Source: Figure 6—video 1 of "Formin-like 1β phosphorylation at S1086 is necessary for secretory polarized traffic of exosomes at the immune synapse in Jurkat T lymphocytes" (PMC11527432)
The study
The authors silence or mutate FMNL1β, an actin-regulating protein, in human Jurkat T cells, let these cells form immune synapses (contacts with an antigen-presenting cell), and examine actin, organelle position and exosome secretion. They also use cells with reduced protein kinase C δ (PKCδ).

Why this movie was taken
It follows FMNL1β in live cells as contacts develop. Jurkat cells carry a plasmid that silences endogenous FMNL1 and expresses silencing-resistant wild-type YFP-FMNL1β (yellow). Raji B cells (blue, CMAC dye), pulsed with the superantigen SEE, are attached to the dish. Upper panel: C3, control clone. Lower panel: P5, PKCδ-silenced clone. Widefield fluorescence time-lapse, 60× objective, the two channels merged. Each panel has its own clock, apparently min:s: 00:00 to 14:40 (C3) and 00:00 to 24:00 (P5). Playback 7 frames per second; frame interval and scale not stated.

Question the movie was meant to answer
Where is YFP-FMNL1β in the T cell over time when it meets a Raji cell, and does this differ between control and PKCδ-silenced cells?

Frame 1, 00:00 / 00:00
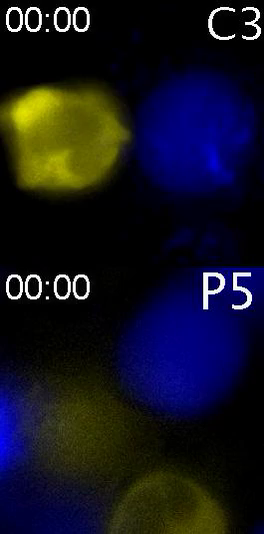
A Jurkat T cell that meets a Raji B cell displaying SEE on MHC class II has its T-cell receptors cross-linked through the superantigen. In such synapses, other work shows, receptor signalling produces diacylglycerol, which brings PKCδ to multivesicular bodies rather than to the synaptic membrane itself [PMC6499072]. Cortical actin builds up at the contact and then clears from its centre, and the centrosome and multivesicular bodies move up to release exosomes there. FMNL1β, a formin that nucleates and elongates actin filaments, is a candidate effector. These cells carry YFP-FMNL1β in place of the silenced endogenous protein, so the movie asks whether it moves to the contact and whether it needs PKCδ to do so.

The control cell has not yet concentrated FMNL1β toward its partner. The protein is spread through the cytoplasm and is richest at the side away from the Raji cell, with a dimmer region that is probably the nucleus. A small FMNL1β-containing protrusion points at the Raji cell across a narrow gap, perhaps a first probing contact. In the PKCδ-silenced clone, one T cell lies between Raji cells, faint and out of focus, so its FMNL1β distribution cannot be judged. A second, sharper T cell shows a thin FMNL1β-positive rim around a darker, probably nuclear, interior. Widefield brightness also rises with cell thickness, so enrichment must be read cautiously.

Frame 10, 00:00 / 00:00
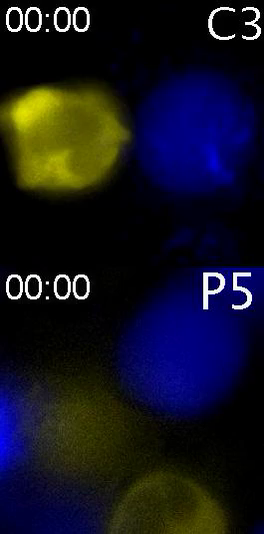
Neither cell pair has visibly changed, and both clocks still read 00:00, so the movie is probably holding its opening time point. The stillness therefore says nothing about how stable the protrusion is or how fast FMNL1β moves.

This state is the baseline for both clones. The control T cell keeps most of its FMNL1β in the cytoplasm away from the Raji cell, with only the small protrusion reaching toward it. If receptor signalling recruits the formin, FMNL1β should rise along a broadening contact relative to the rest of the same cell. The PKCδ-silenced T cells also show no FMNL1β enrichment facing a Raji cell, but the one between the Raji cells is too blurred to serve as a firm starting point. Comparing the clones will depend on later frames in which a contact is in focus.

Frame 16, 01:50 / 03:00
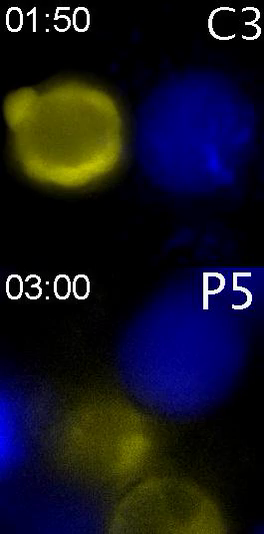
The control T cell has pulled back its probing protrusion and rounded up, so the first approach had not matured into a synapse by 01:50. Its angular rear has gone, leaving a rounded, bleb-like bulge that contains FMNL1β on the side away from the Raji cell. Cortical actomyosin contraction would explain both changes, though myosin is not labelled. FMNL1β now forms a ring around the dim, probably nuclear centre, thickest along one flank rather than facing the Raji cell. The ring is broad, so it may be largely cytoplasm squeezed around the nucleus rather than cortical recruitment.

In the PKCδ-silenced clone, the T cell between the Raji cells has come into better focus by 03:00, probably by settling or moving, and lies closer to one of them. It holds a FMNL1β-rich patch near that Raji cell but partly facing the neighbouring T cell. The blurred start means this patch cannot be called newly recruited. The second T cell is little changed.

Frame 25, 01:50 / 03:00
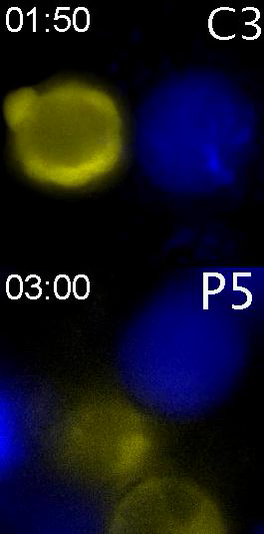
Neither clone has visibly changed, and both clocks still read 01:50 and 03:00, so the movie is holding this time point too. The persistence of the control cell's bulge and of the patch in the PKCδ-silenced cell therefore says nothing about how stable they are.

At this stage the control T cell is still separated from the Raji cell by a narrow dark gap, and its FMNL1β is not concentrated on the facing side. That fits a cell whose receptors have not yet engaged enough superantigen to build a synapse, although a thin contact out of the focal plane could be missed. The PKCδ-silenced T cell is closer to its Raji partner, but its patch lies off to one side of the apparent contact. It could be a cytoplasmic pool, perhaps near the centrosome, as readily as formin at the cortex. Whether the patch shifts to the contact or stays put will be more telling.

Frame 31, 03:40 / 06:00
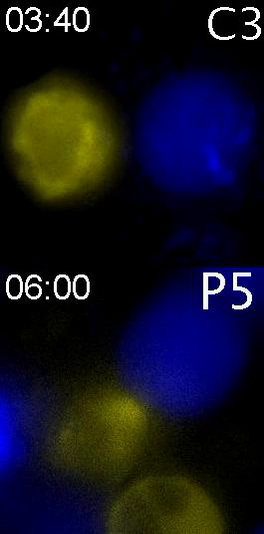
The PKCδ-silenced T cell now has its FMNL1β-rich region directly against the Raji cell. At 03:00 the patch lay off to one side, toward the neighbouring T cell; by 06:00 it is broader and fills the corner of the cell that meets the Raji cell. This is the first sign in either clone of FMNL1β facing a partner, and it suggests that reduced PKCδ does not prevent such positioning. The formin could have been recruited to the contact cortex, but a cytoplasmic pool could also have swung round as the cell turned or its centrosome reoriented, and widefield blur cannot separate these. The second T cell is little changed.

The control T cell has resorbed its rear bulge, as blebs do when cortex reassembles beneath the membrane. Its FMNL1β has become less heavy along the flank, and a band now lies on the Raji-facing side of the probable nucleus. This band sits inside the cell edge, across a persisting gap, so it is not yet synaptic recruitment. The cell is also blurrier, so part of the redistribution may reflect a shift in focus.

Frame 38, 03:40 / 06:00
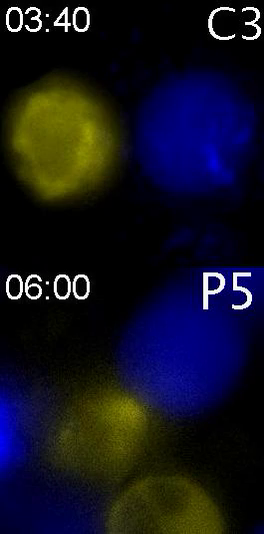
Neither clone has visibly changed and both clocks still read 03:40 and 06:00, so the movie is again holding one time point. The lasting FMNL1β-rich region beside the Raji cell in the PKCδ-silenced clone is therefore not evidence of a stable synapse.

The PKCδ-silenced T cell has its formin facing a partner, whereas the control cell is still across a gap from its Raji cell. This difference probably reflects when each cell met its partner rather than an effect of PKCδ, so the clones cannot yet be compared. Position also differs from activity. Formins of this family are held autoinhibited, and in the related FMNL2, phosphorylation of S1072 within the autoregulatory domain by PKCα or PKCδ relieves that block. Earlier Jurkat work reports PKCδ-dependent phosphorylation of FMNL1β itself in the matching region, possibly at S1086 [PMC7890359]. PKCδ could thus matter for FMNL1β's actin assembly even if the protein reaches the contact without it, and this movie, with no actin or phosphorylation label, cannot test that.

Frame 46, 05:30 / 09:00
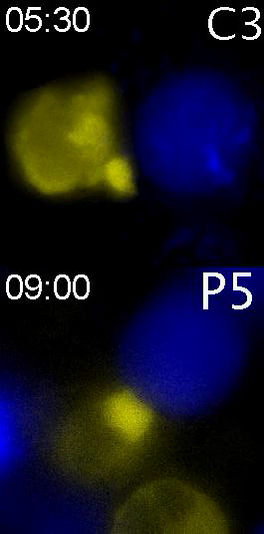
The control T cell has now polarised toward its Raji partner. Between 03:40 and 05:30 its rounded front became a flatter, angular face, and a FMNL1β-rich protrusion grew from one corner toward the Raji cell. Actin polymerisation probably drives this protrusion, and FMNL1β may contribute, although a thick lobe full of cytoplasm would also look bright. The earlier band beside the nucleus has become a compact patch on the Raji-facing side, set back from the edge, perhaps cytoplasm around the centrosome. A dark gap still separates most of the two surfaces, so a broad synapse is not established.

In the PKCδ-silenced clone, FMNL1β has condensed into a bright patch against the Raji cell by 09:00, while the rest of that T cell looks no brighter. This strengthens the case for real accumulation despite reduced PKCδ, though focus or local thickness may add to it. The patch extends well into the cell, so it probably includes a cytoplasmic pool as well as any cortical formin.

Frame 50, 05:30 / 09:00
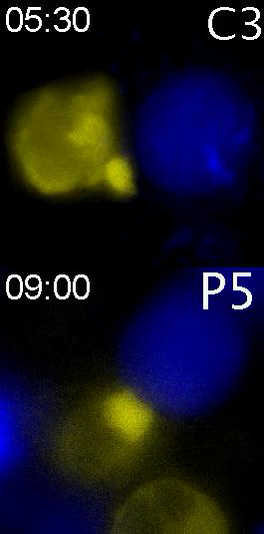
Neither clone has visibly changed, and the clocks still read 05:30 and 09:00, so the movie is holding this time point and the control protrusion and the patch in the PKCδ-silenced cell cannot be called stable.

Both clones now have FMNL1β biased toward a Raji cell, but differently. The control T cell splits it between a protrusion reaching its partner's edge and a separate patch beside the probable nucleus, whereas the PKCδ-silenced T cell holds one patch against the Raji surface. The control pattern would suit a cell still extending its front while its centrosome, where FMNL1 has been reported in other T-cell work, turns toward the partner; no centrosome marker tests this here. If so, the inner patch should move up to the contact as the gap closes. With one cell pair per clone, the difference could equally reflect contact stage or viewing angle.

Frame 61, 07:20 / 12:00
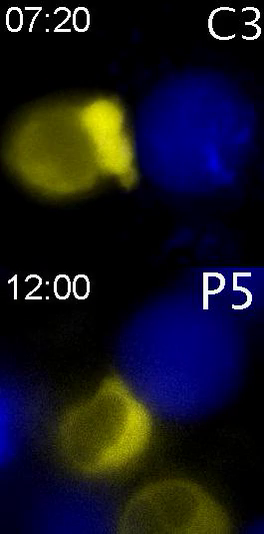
The control T cell has swung its FMNL1β forward, as expected if the contact is maturing. Between 05:30 and 07:20 the inner patch and the protrusion gave way to one bright band across most of the Raji-facing side, while the protrusion shrank to a small tip. The rest of the cell is no brighter and its probable nucleus now sits behind the band, so FMNL1β has most likely redistributed within the cell, perhaps with centrosome reorientation. The band is too deep to be cortex alone and probably includes packed cytoplasm. The gap is the narrowest so far but still dark in the middle. The Raji image has not changed at all since 00:00 and is probably a held CMAC picture, so tight adhesion is neither shown nor excluded.

In the PKCδ-silenced clone, FMNL1β no longer forms a compact patch. It forms a crescent around the probable nucleus, partly along the Raji cell and partly along the flank toward the neighbouring T cell, and a small protrusion follows the Raji surface. The cell is sharper now, so my 09:00 reading of real accumulation is weakened: much of that patch may have been out-of-focus cytoplasm.

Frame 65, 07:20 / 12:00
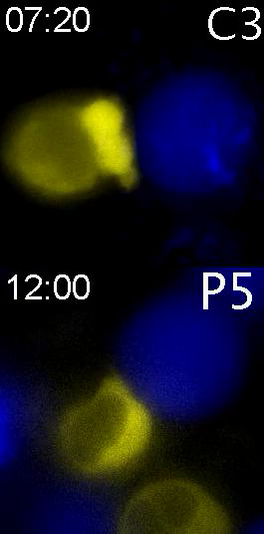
Neither clone has visibly changed and both clocks still read 07:20 and 12:00, so the movie is holding this time point. The control band and the PKCδ-silenced crescent therefore gain no evidence of persistence.

Both T cells now have an off-centre, probably nuclear region with FMNL1β packed on one side of it. In a Jurkat cell the nucleus fills most of the volume, so any cytoplasmic protein would pool wherever the nucleus leaves room. The two cells show much the same contrast, with FMNL1β about three times brighter on the packed side than over the probable nucleus, so brightness alone does not mark the control cell as the one with true recruitment. The control band has a somewhat sharper inner border and lies wholly toward the Raji cell, while the crescent lies only partly along its partner. Real concentration toward the partner is therefore possible in the control, but displaced cytoplasm could explain much of both patterns. A second, inert cytoplasmic marker would be needed to settle this, and one cell per clone cannot assign the difference to PKCδ.

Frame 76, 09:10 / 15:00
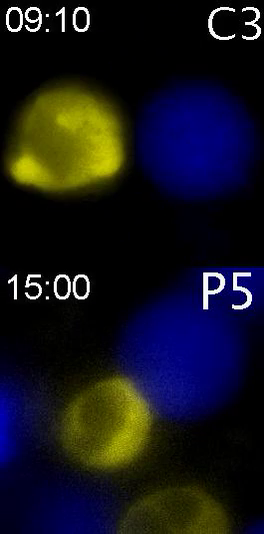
The control T cell no longer shows the strong forward band of FMNL1β, so the 07:20 state gains no support as a settled synapse, and my reading of it as a maturing contact now looks premature. By 09:10 the cell appears rounded, without its tip and across a wider gap from the Raji cell. Its FMNL1β is split between a broader, less sharply bounded zone still biased toward the partner, a compact bulge at the opposite pole and a small inner patch. The opposite bulge could be a bleb or a uropod-like rear, either probably driven by actomyosin contraction. The cell may be probing and retracting because superantigen engagement is still too weak to hold it. However, the Raji image changes for the first time in the same step, turning smooth and shifting sideways along the gap, so a new focal plane probably accounts for part of the loss.

The PKCδ-silenced T cell has withdrawn its protrusion along the Raji surface but kept its FMNL1β crescent from 12:00 to 15:00, the first persistence between distinct time points. Its apposition to the Raji cell also persists, yet a nucleus held off-centre would maintain the same crescent without formin recruitment.

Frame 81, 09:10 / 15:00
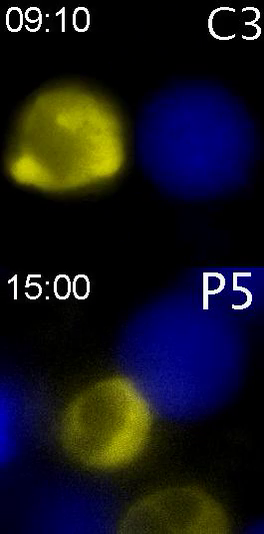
Neither clone has visibly changed and both clocks still read 09:10 and 15:00, so the movie is holding this time point. The control cell's split FMNL1β pools and the PKCδ-silenced crescent gain no further evidence of persistence.

The control T cell's rear bulge is at least as bright as its partner-facing zone. A small bulge should hold less cytoplasm in depth than the cell body, so this brightness suggests that FMNL1β is concentrated there, unless the bulge is thick along the viewing axis. In other work, FMNL1 has been linked to membrane blebbing and to actin assembly at the rear of migrating T cells, so this formin may serve cell shape and motility as well as the synapse. Bright FMNL1β facing a Raji cell is therefore not, by itself, proof of receptor-driven recruitment. A front pool that outlasts the rear one would be stronger evidence.

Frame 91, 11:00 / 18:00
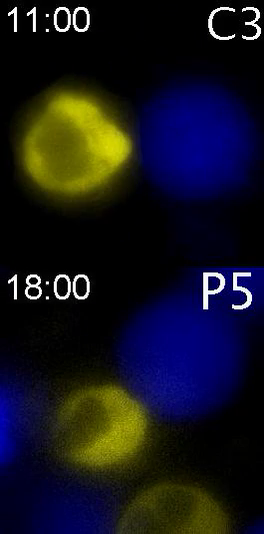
The control T cell has repolarised toward the Raji cell, and its front FMNL1β pool has outlasted the rear one. Between 09:10 and 11:00 the rear bulge was resorbed, leaving only a weak patch in a thin rim. The partner-facing zone meanwhile sharpened into a pointed, FMNL1β-rich lobe that narrows the gap, with a second, weaker lobe on one flank. This is the front bias I said would be stronger evidence for recruitment, but the probable nucleus again lies behind the lobe, so displaced cytoplasm contributes. The cell appears to alternate between advancing and rounding up, probably through actin-driven protrusion and actomyosin contraction, and a gap still remains.

In the PKCδ-silenced T cell, the probable nucleus lies further from the Raji cell by 18:00 and the FMNL1β crescent has broadened. FMNL1β fills the Raji-facing half and the flank toward the neighbouring T cell without peaking at the apposed edge. That persistence fits nuclear displacement, perhaps with centrosome reorientation, better than cortical recruitment.

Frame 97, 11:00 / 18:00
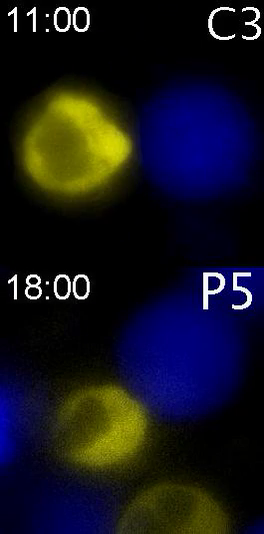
Neither clone has visibly changed and both clocks still read 11:00 and 18:00, so the movie is holding this time point. The control lobe and the broad FMNL1β crescent in the PKCδ-silenced cell gain no further evidence of persistence.

The two T cells differ in where FMNL1β peaks. In the control cell it is brightest close to the tip of the tapering lobe, where the cytoplasm should be thinner than in the body. Displaced cytoplasm alone explains that poorly, so some FMNL1β is probably concentrated at the front, perhaps with the actin that extends it. In the PKCδ-silenced cell it is nearly even across the crescent, as a freely distributed cytoplasmic pool would be. PKCδ could be needed to concentrate the formin at the front, but this cell already lies against its Raji partner while the control cell is still reaching across a gap, so contact stage could explain the contrast equally well.

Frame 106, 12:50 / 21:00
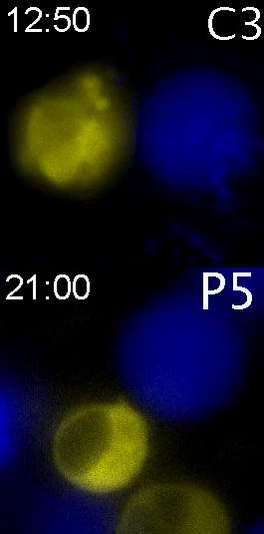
The control T cell has not held its pointed FMNL1β-rich lobe, so the advance at 11:00 did not secure a lasting synapse in the plane we can see. By 12:50 FMNL1β forms a dimmer, irregular band on the Raji-facing side of the probable nucleus, set back from the edge, with small globular FMNL1β-containing structures at one front corner. These could be blebs or ruffles cut across, probably driven by cortical contraction or actin assembly. The Raji cell also shows new texture and ragged edges, so the focal plane has probably shifted, and the lobe may lie outside it.

The PKCδ-silenced T cell has rounded up and drawn away from its Raji partner toward the neighbouring T cell and a second, blurred Raji cell, leaving only a small FMNL1β-containing tip directed at the first. My earlier view of persistent apposition therefore no longer holds. FMNL1β still forms a crescent beside the sharply outlined, probable nucleus, but the crescent is no longer even: its end beside the second Raji cell is about a third brighter than the part facing the T-cell neighbour. The T cell may be turning to a new presenting cell, or its cytoplasm may simply be packed there. The blurred Raji cell lies out of focus, so contact with it cannot be judged.

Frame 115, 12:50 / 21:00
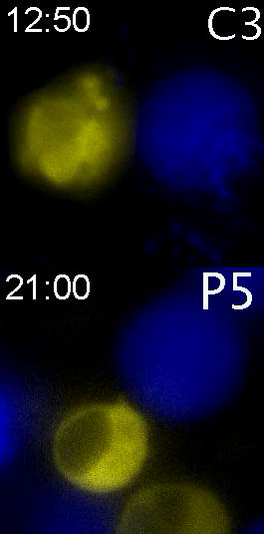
Neither clone has visibly changed and both clocks still read 12:50 and 21:00, so the movie is holding this time point. The control cell's irregular band and the PKCδ-silenced crescent gain no evidence of persistence.

The PKCδ-silenced T cell may not have fully let go of its Raji partner. Its small tip points at the Raji surface from an otherwise smooth, round cell, as a membrane tether would if a few adhesions outlasted the main contact, although it could equally be a new probe. FMNL1β is no brighter in the tip than in the crescent, so the formin shows no clear concentration at this remnant. It peaks instead beside the second, blurred Raji cell, where a new contact is possible but unresolved. The neighbouring T cell also shows FMNL1β around a dimmer, probably nuclear region, with no clear synapse in view. That supports nuclear exclusion as a sufficient cause of such patterns, although this neighbour is partly outside the field and could have an unseen contact.

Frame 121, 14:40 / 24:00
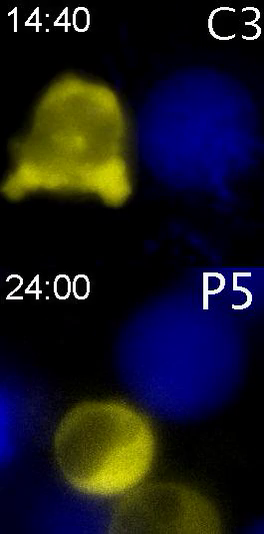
The control T cell has taken up a second polarity axis, roughly at right angles to its Raji partner, so its last clock time shows no settled synapse. Since 12:50 its irregular front band has given way to two FMNL1β-rich corner lobes joined by a concave edge, while the Raji-facing flank keeps only a thin rim. Concave edges between lobes often form where contractile actomyosin spans two adhesions, though the cell could be pressed against an unlabelled neighbour. The lobe nearer the Raji cell is brightest, but FMNL1β in both suggests a role in general protrusion and cell shape. A small central FMNL1β spot could mark the centrosome; if so, it has not reached the contact.

The PKCδ-silenced T cell has lost its tip and has not closed the gap to its first Raji partner, so the withdrawal at 21:00 has held. The neighbouring T cell has instead shifted toward it, and the two now abut or overlap. Its FMNL1β crescent has brightened and still peaks beside the second, blurred Raji cell, with the rest facing the T-cell neighbour and less toward the first Raji cell. This could be polarity toward a new presenting cell or cytoplasm packed opposite the nucleus, and no synapse is resolved there. Neither cell ends with clear FMNL1β enrichment at its first partner in this plane, and one pair per clone cannot establish a PKCδ effect.

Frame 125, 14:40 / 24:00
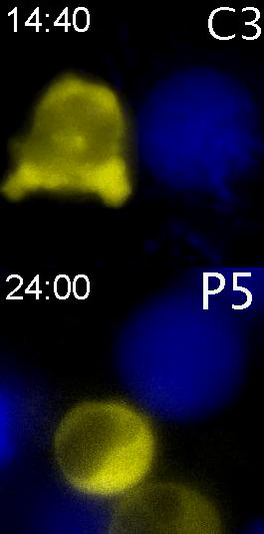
Neither clone has visibly changed, and both clocks still read 14:40 and 24:00. The movie is holding this time point, so the control cell's two lobes and the PKCδ-silenced crescent gain no evidence of persistence.

Across the distinct time points, the control T cell has repeatedly rebuilt its shape, with FMNL1β often brightest in its lobes and bulges. The PKCδ-silenced T cell has mostly stayed round, with FMNL1β in a smooth crescent beside its probable nucleus since 12:00. In other work, PKCδ-silenced Jurkat clones, P5 among them, form as many conjugates as controls but remodel synaptic actin and polarise their multivesicular bodies poorly [PMC6499072], so weaker cortical remodelling could underlie this contrast. Yet in a companion movie of this study, control-clone T cells carrying FMNL1β phosphosite mutants also round up with such crescents, so the shape is not specific to PKCδ loss. One cell per clone, different contact geometry and unequal sampling leave the explanation a guess.

The control cell's small central FMNL1β spot overlies the probable nucleus. That could still be the centrosome, lying above, below or in an indentation of the nucleus, but without a centrosome marker it cannot be told from a local thickening of cytoplasm.

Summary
Superantigen on a Raji cell cross-links the Jurkat T-cell receptor. Other work shows that this signalling remodels cortical actin and brings the centrosome and multivesicular bodies to the contact. FMNL1β assembles actin filaments and could serve these steps.

In the control T cell, FMNL1β was mostly away from the partner at 00:00. It formed a ring in the rounded cell by 01:50, with an inner band toward the Raji cell at 03:40, then a strong Raji-facing band at 07:20. It was split between front and rear at 09:10, gathered again in a Raji-facing lobe at 11:00, and ended in two corner lobes at 14:40.

In the PKCδ-silenced T cell, initially out of focus, FMNL1β faced the Raji cell by 06:00. It formed a crescent beside the probable nucleus from 12:00 to 18:00. By 21:00 the cell had left that Raji cell, and at 21:00–24:00 its FMNL1β peaked beside a second, blurred Raji cell, with the rest toward the neighbouring T cell.

Both cells therefore polarised FMNL1β transiently toward their first partner. Displaced cytoplasm probably contributed in both.

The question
The movie answers this partly. FMNL1β moved toward the Raji-facing side in both clones: in the control at 07:20 and 11:00, and in the PKCδ-silenced cell at 06:00, 09:00, 12:00, 15:00 and 18:00. Reduced PKCδ therefore does not prevent this positioning. Neither cell kept it at its first partner to the end (14:40, 24:00).

The control band had a sharper inner border, but its contrast with the probable nucleus was about the same as in the PKCδ-silenced cell, roughly threefold at 07:20 and 12:00. One cell pair per clone, different contacts and unequal sampling cannot show a PKCδ effect. True cortical recruitment is unproven, because widefield blur mixes cortex with cytoplasm. Earlier work reports PKCδ-dependent phosphorylation of FMNL1β [PMC7890359], so PKCδ may govern its activity, which this movie does not report. I treated the control's dark gap as separation, but CMAC marks Raji cytoplasm rather than membrane, and the control Raji image does not change from 00:00 to 07:20, so it is probably a held picture. Thin contacts could be missed.

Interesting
1. The control cell also concentrated FMNL1β away from the Raji-facing side, in a rear bulge (09:10) and in the lobe farther from its partner (14:40). The formin may support general protrusion or blebbing. Confidence is moderate for the location and low for the role. Image FMNL1β with F-actin and a volume marker, with and without superantigen.

2. The control cell gathered FMNL1β toward its partner, partly lost that concentration, then gathered it again (07:20, 09:10, 11:00). This may be repeated probing before stable engagement. Confidence is low to moderate for the reversals, because the Raji image also changes plane at 09:10 and 12:50, and low for a rhythm, given sampling every 1:50. Use faster confocal imaging with calcium and membrane markers, varying the SEE dose.

3. The PKCδ-silenced cell ended round, with its smooth FMNL1β crescent brightest beside a second Raji cell (21:00–24:00), while the control cell formed lobes. The T cell may have switched presenting cells, or its cytoplasm may have been displaced; PKCδ may also act on FMNL1β activity or cortical remodelling rather than position. Confidence is low, and control-clone cells with phosphosite-mutant FMNL1β in a companion movie also show round crescents. Compare partner changes, shape and actin dynamics in three dimensions across many cells, restoring PKCδ or expressing the phosphosite mutants.

